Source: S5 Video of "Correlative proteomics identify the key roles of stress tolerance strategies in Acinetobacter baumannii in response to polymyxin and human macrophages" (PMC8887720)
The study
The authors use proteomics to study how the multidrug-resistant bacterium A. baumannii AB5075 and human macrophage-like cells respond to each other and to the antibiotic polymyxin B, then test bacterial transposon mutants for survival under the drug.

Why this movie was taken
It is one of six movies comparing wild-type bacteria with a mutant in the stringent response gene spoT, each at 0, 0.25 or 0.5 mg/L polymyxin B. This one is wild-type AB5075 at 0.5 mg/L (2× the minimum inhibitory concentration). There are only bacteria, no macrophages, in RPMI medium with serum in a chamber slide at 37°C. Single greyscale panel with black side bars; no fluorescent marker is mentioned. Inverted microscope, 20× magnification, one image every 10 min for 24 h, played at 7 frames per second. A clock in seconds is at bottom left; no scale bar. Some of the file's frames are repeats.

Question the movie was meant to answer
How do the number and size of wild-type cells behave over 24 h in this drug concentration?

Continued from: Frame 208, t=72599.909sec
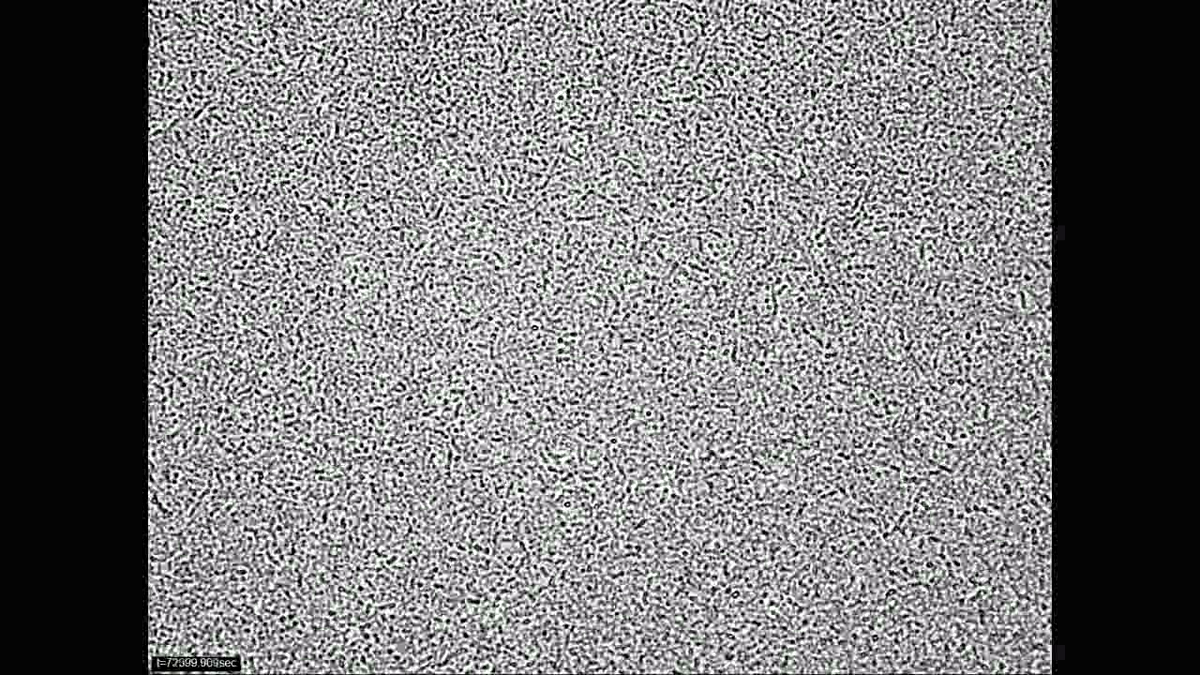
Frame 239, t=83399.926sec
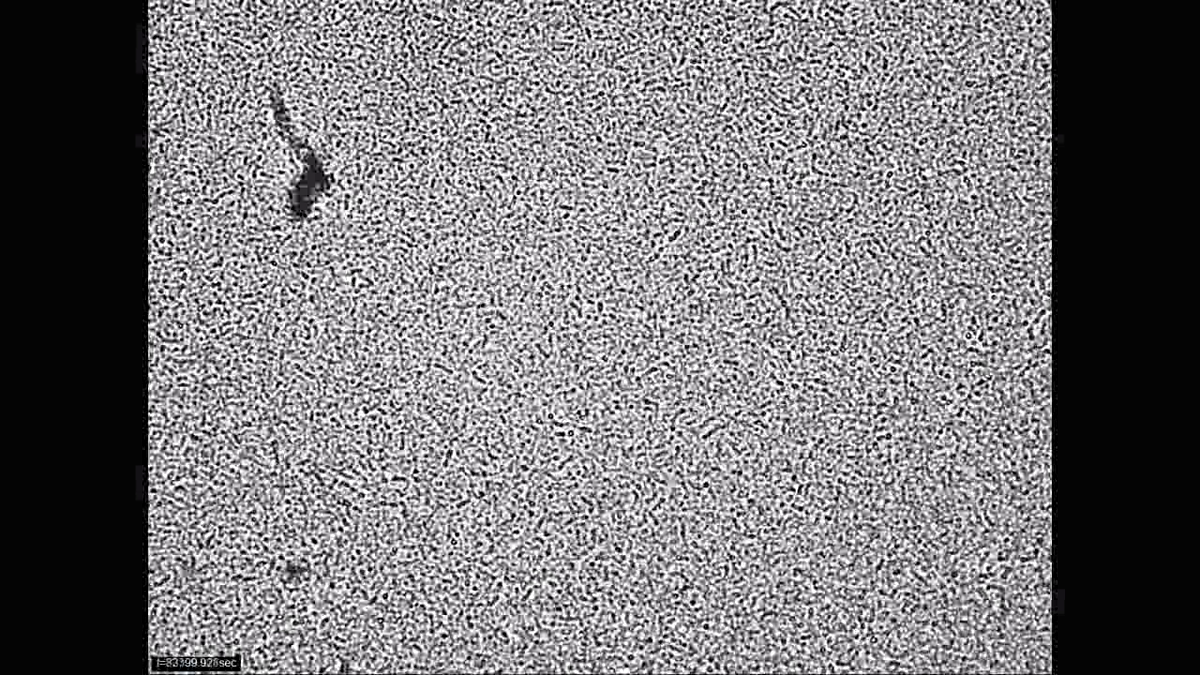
The wild-type population still covers the chamber floor at 23 h 10 min, with no clear net change over these three hours and no gaps opened by polymyxin B. Ten hours of unbroken crowding after rapid regrowth makes a nutrient-limited plateau more likely, although balanced turnover or exchange with suspended cells would look the same. Cells remain compact rods, dots and occasional doublets, without resolved swelling or lysis; a sparser look in freshly stored, sharper images again reversed.

A large, dense aggregate with a trailing strand now lies over the layer, and it came from outside the view. Ten minutes earlier its body was just crossing the edge, and it has since moved inward in the direction the earlier clumps took, so it was carried in and was not built here by division. A small dark patch seen 30 minutes earlier near the strand's present position had already moved well along the same path before the aggregate entered, so it was a separate clump. The aggregate's ragged, opaque body could be bacteria bound by matrix, a detached biofilm fragment, or serum debris; the movie cannot tell. Aggregation elsewhere in the chamber remains possible, but the surrounding cells show no clear gathering.

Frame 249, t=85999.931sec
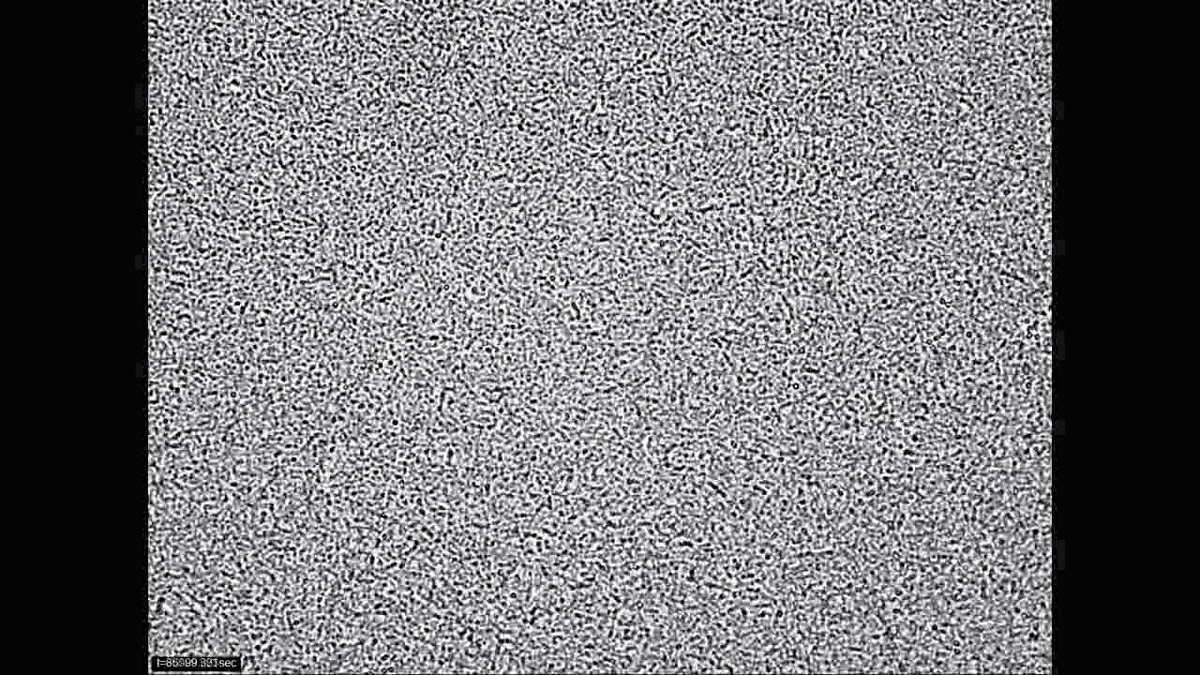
The wild-type population ends the movie still covering the chamber floor, with no clear net change over this last hour, which by the regular image spacing runs to about 24 h 10 min. Cells remain compact rods, dots and doublets with a few ring-like bodies, and polymyxin B opens no gaps. The sequence is therefore delay, early swelling and chaining, regrowth, then a long, probably nutrient-limited plateau; resistance, tolerance and loss of free drug remain unresolved.

The large aggregate was passing through. It crosses the view with its strand trailing, about twice as fast in its second ten-minute step as in its first, and is gone by the third. It keeps roughly the same form, so its material is bound together, and this speed suits an uneven current. The layer shows no bare track behind it, so it probably rode above the cells, or loose cells refilled its path. Its brief stay also shows that it had no part in building or thinning the layer beneath.

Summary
Polymyxin B binds lipid A and disrupts the envelope of *A. baumannii*, so survival depends on tolerance, a resistant subpopulation or loss of free drug. The wild-type population began as nearly 500 scattered, mostly dark coccobacilli and showed no clear net increase by 3 h 10 min, when pale, hollow-looking bodies were commoner. By 6 h 10 min numbers had about tripled. Some cells had become swollen, pale-centred doublets and chains, suggesting envelope damage and failed separation, while small, slender cells accumulated. From about 7 h 30 min to 9 h 20 min a dense crowd of small cells crossed the view and spread out, largely by drift (29400 s). Dark, compact rods then increased from about 10 h 20 min and formed a near-continuous layer by about 13 h. That layer persisted to the end, about 24 h 10 min, with loose cells still shuffling, probably at a nutrient-limited plateau. No lysis was resolved at any point.

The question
The movie answers this partly. Cell number clearly rises at 2× MIC, after a delay of several hours: compare the sparse cells at 0 s with the crowded layer at 50399 s, where about twenty times as many can be resolved. The layer then shows no clear gain or loss at 59999 s or in the last frame, but overlap hides slow growth or turnover, and drift prevents a growth rate. Cell size diverges mid-movie, when swollen, chained cells coexist with small ones (29400 s). Later visible cells are mostly short, compact rods, but crowding, focus, compression and the missing scale bar prevent measurement. Alone, the movie shows neither a drug effect nor a role for SpoT. In the drug-free companion movie, wild-type cells rise four- to fivefold in 70 minutes and are crowded by about 2 h, so the long delay here is probably the drug's effect; the spoT mutant at this concentration stays sparse for 24 h. Each is a single field with a different starting density.

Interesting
First, cells of one strain split into swollen chains and small, separate cells. This could reflect uneven drug damage, with septation or separation impaired in some. In *A. baumannii*, losing the cell-wall synthase PBP1A also causes chaining and helps colistin-selected cells live without lipooligosaccharide (PMC8545086). I am confident of the two forms, less so of the cause. Membrane and cell-wall dyes in a flow-free device, with single-cell tracking, would test it; a permeability dye alone would not show death, because some dye-positive AB5075 cells divide in a polymyxin probe (PMC13595966).

Second, dark, compact rods carried the late regrowth while the earlier small cells stayed faint. They could be a lipid A-modified subpopulation, or cells released by falling free drug. I am moderately sure of the succession and unsure of its cause. Re-exposing regrown cells to fresh polymyxin, population analysis, *pmrAB* and *lpx* sequencing, lipid A mass spectrometry and assays of residual drug would separate these.

Third, a large aggregate drifted in at about 23 h, kept its form while crossing the view and left within about 40 minutes, so its material is bound together. It could be detached biofilm or serum debris; which is a guess. DNA and matrix stains, and cell-free medium controls, would show.

